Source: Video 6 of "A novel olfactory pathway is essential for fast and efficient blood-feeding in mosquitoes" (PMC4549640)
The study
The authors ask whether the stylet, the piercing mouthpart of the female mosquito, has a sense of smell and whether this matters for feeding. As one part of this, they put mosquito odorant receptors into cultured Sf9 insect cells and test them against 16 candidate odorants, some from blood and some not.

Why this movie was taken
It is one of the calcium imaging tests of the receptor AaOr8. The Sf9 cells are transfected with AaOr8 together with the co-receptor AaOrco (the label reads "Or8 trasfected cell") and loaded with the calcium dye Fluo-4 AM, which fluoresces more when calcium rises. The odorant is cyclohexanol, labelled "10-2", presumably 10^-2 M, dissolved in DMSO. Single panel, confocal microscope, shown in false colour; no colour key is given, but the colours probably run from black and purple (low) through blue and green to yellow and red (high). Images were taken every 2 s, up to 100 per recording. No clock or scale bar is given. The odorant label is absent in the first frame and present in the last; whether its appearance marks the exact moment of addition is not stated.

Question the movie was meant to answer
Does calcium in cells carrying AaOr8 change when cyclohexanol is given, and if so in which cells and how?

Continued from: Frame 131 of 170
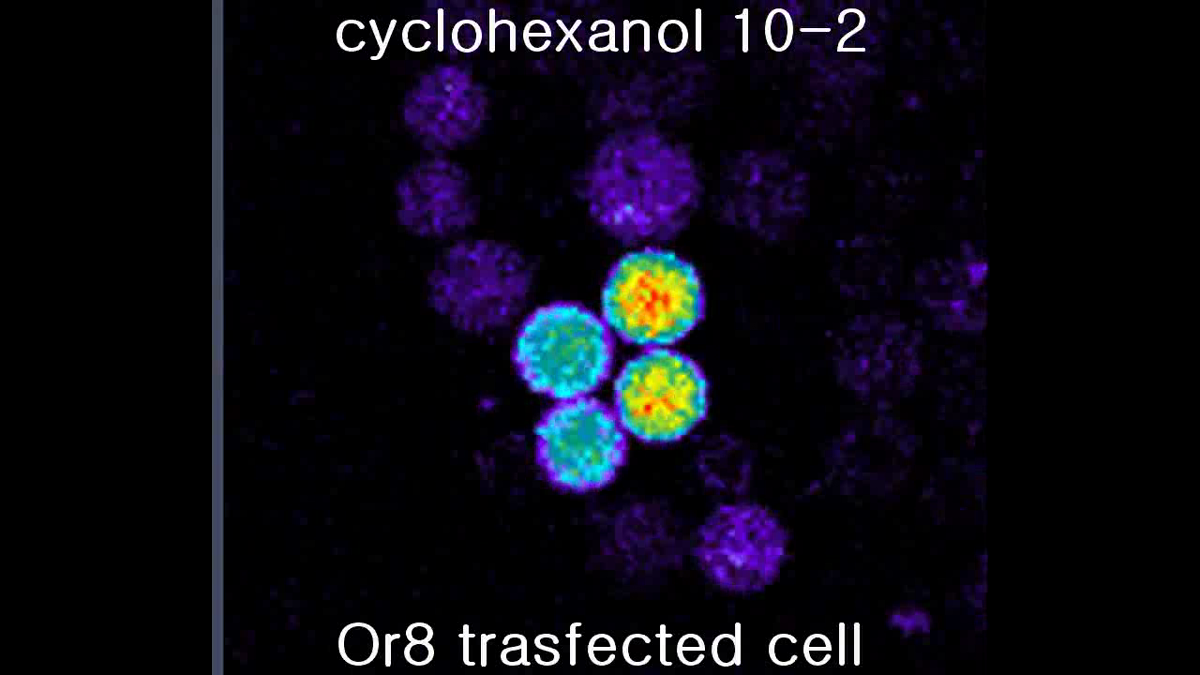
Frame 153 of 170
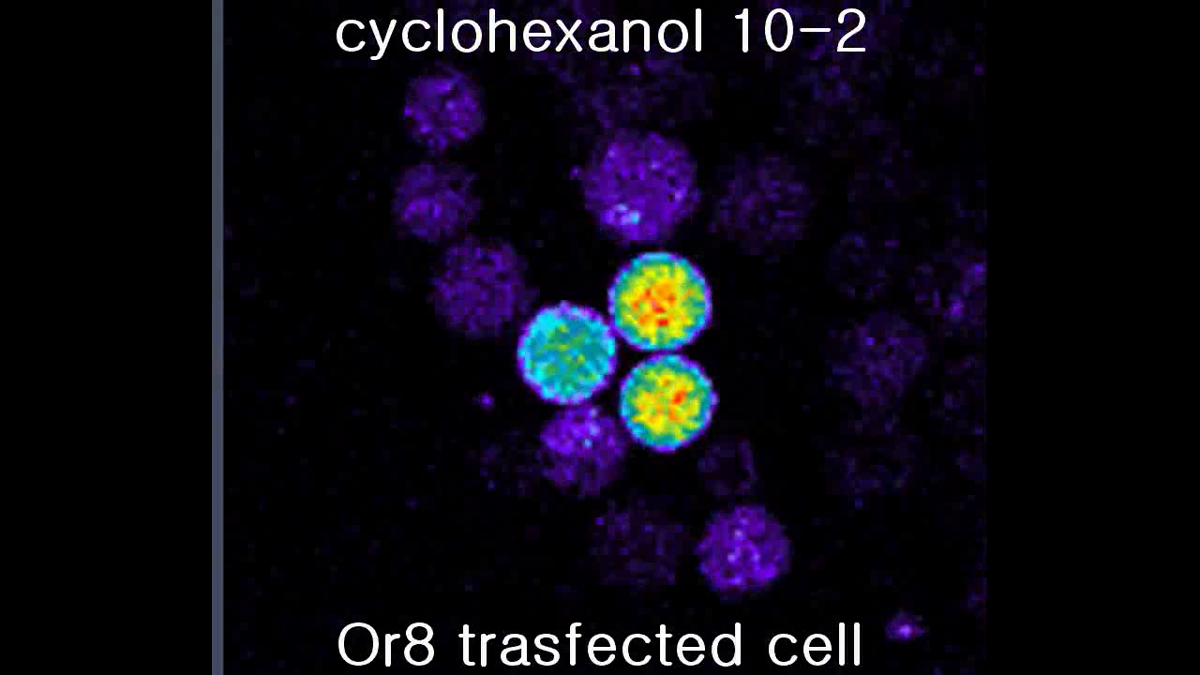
One Sf9 cell in the weaker bright pair is probably losing its Fluo-4 through a failing plasma membrane. The fall begins just after the start of the interval: about half the signal is gone within some 8 frames, and the rest drains more slowly to nearly the level of the dim neighbours. Its round body stays in place and its edge becomes less distinct. The signal passes below the cell's own starting level, which makes simple pumping-out of odorant-driven calcium less likely. A shift out of the optical section could contribute, but its touching partner stays sharp and steady.

The brighter pair also holds its plateau, so the event is confined to one cell and is not a shared end to odorant stimulation. My argument from retained dye therefore no longer covers all four cells. If this cell is dying, stress may have contributed to its earlier calcium rise, and swelling may have strained its membrane. Some dim neighbours could likewise be cells that had already lost dye, so their weak signals say little about how much calcium they hold.

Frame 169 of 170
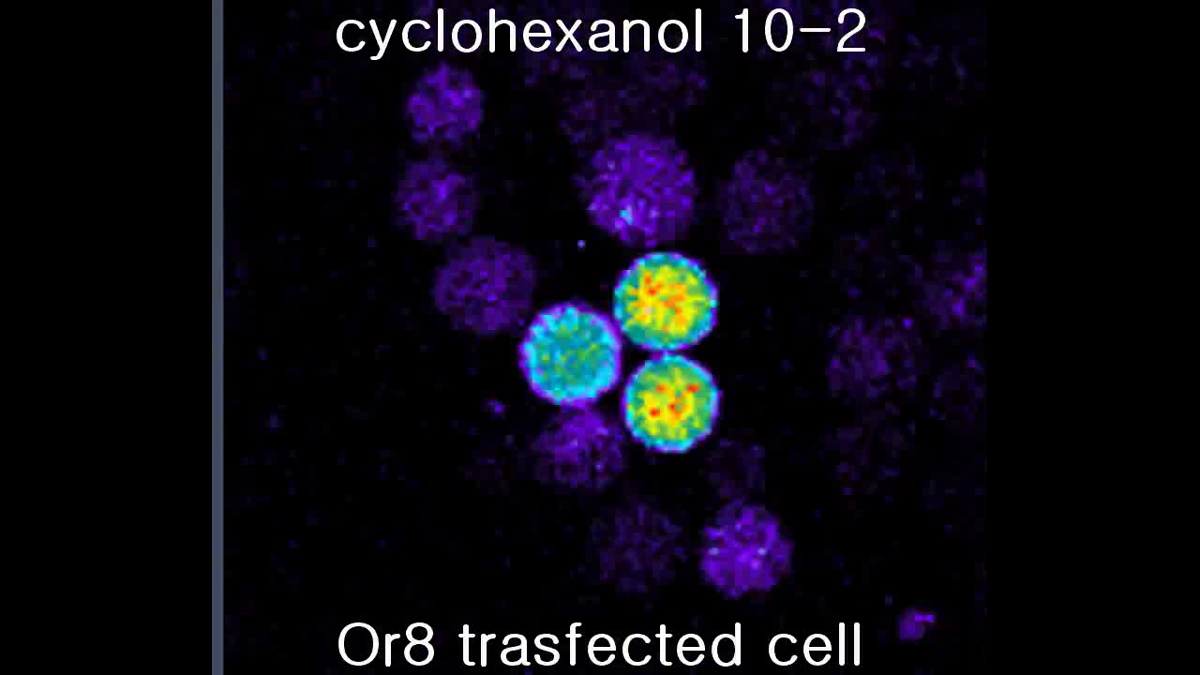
The three remaining bright Sf9 cells still hold calcium at a plateau, with cyclohexanol labelled to the end. Fluo-4 flickers in both cells of the brighter pair without clear net change, and the weaker cell stays steady beside its faded partner. Whatever struck that partner has therefore not spread by contact.

The faded cell does not recover. It dims slightly further, loses most of its flecks and its edge blurs. A calcium dip in an intact cell could have reversed, so this favours lasting dye loss through a damaged membrane, though movement out of focus is still possible.

Overall, calcium probably rose slowly in all four bright cells from shortly before the odorant label and then stayed up in three. Several dim cells, including the larger one, ended brighter than they began, by a small amount in absolute terms, while others did not. Sustained AaOr8/AaOrco opening fits, but without a visible transfection marker, a DMSO control or washout, this recording alone cannot separate receptor activation from a slow leak in stressed cells.

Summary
Sf9 cells expressing AaOr8 and AaOrco should gain an odorant-gated cation channel: when it opens, calcium enters, Fluo-4 brightens, and pumps oppose the rise. Almost every image is shown twice, giving 86 distinct images. If these are the original images taken 2 s apart, one video frame is about 1 s.

Five cells were strongly fluorescent and steady until about frame 21, while an accelerating flow carried some of them and swept one out of view. Calcium probably began to rise in the other four between frames 23 and 29, before the label appeared at frame 31. The brighter pair climbed fastest until about frame 40, then slowly, and levelled off by about frame 87; the other pair climbed until about frame 131. There was no recovery. Several dim neighbours and the larger cell also brightened slowly to the end, while a few faded. From about frame 132, one cell of the weaker pair lost most of its signal, half of it within about 8 frames.

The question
The movie answers partly. Calcium probably rose in all four bright cells: Fluo-4 ended about 1.6–1.8 times its starting level on the display scale, a similar proportion in each before one failed. The rise was gradual and sustained. Smaller gains in several dim cells may be weak responses or a focus change.

It does not show that AaOr8 caused the rise. No marker identifies transfected cells, the rise starts before the label, and there is no DMSO-only, AaOrco-only or washout period. A label that lags addition is plausible: in one of the paper's AaOr49 recordings, Fluo-4 also rises before the label. In other work AaOr8 is narrowly tuned to (R)-1-octen-3-ol, and related alcohols need much higher doses (PMC3128099), so a non-specific effect at 10^-2 M must be excluded.

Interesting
First, the initially bright cells gained most in absolute terms but about equally in proportion. This would fit one shared calcium change seen through different dye loads, or more receptor and spontaneous AaOrco opening in the brighter cells. Bright cells also respond best in the paper's recordings of AaOr8 with 1-octen-3-ol and AaOr49 with other alcohols. I am confident of the pattern, not its cause. A transfection marker with a ratiometric calcium dye would separate these.

Second, the bright cells swelled. The brighter pair became about 17% wider and its touching cells' centres moved apart by the same amount, which brighter edges cannot explain; dim cells hardly changed width. Swelling continued after calcium levelled off. Cation entry with water, or solvent stress, could drive it; in other work, toxin pores that pass ions make cells swell and die (PMC6503997). I am fairly sure of the swelling. A membrane dye and z-stacks in untransfected and DMSO-treated controls would test its cause.

Third, one cell abruptly lost signal while its touching partner held its plateau. Membrane failure is likeliest, perhaps after swelling or calcium overload; focus loss remains possible. Bright cells also lost signal after a rise in the AaOr49 recordings, so this is not peculiar to AaOr8. I am fairly sure the loss was local, less sure of death. Propidium iodide and a cyclohexanol dose series in control cells would help.

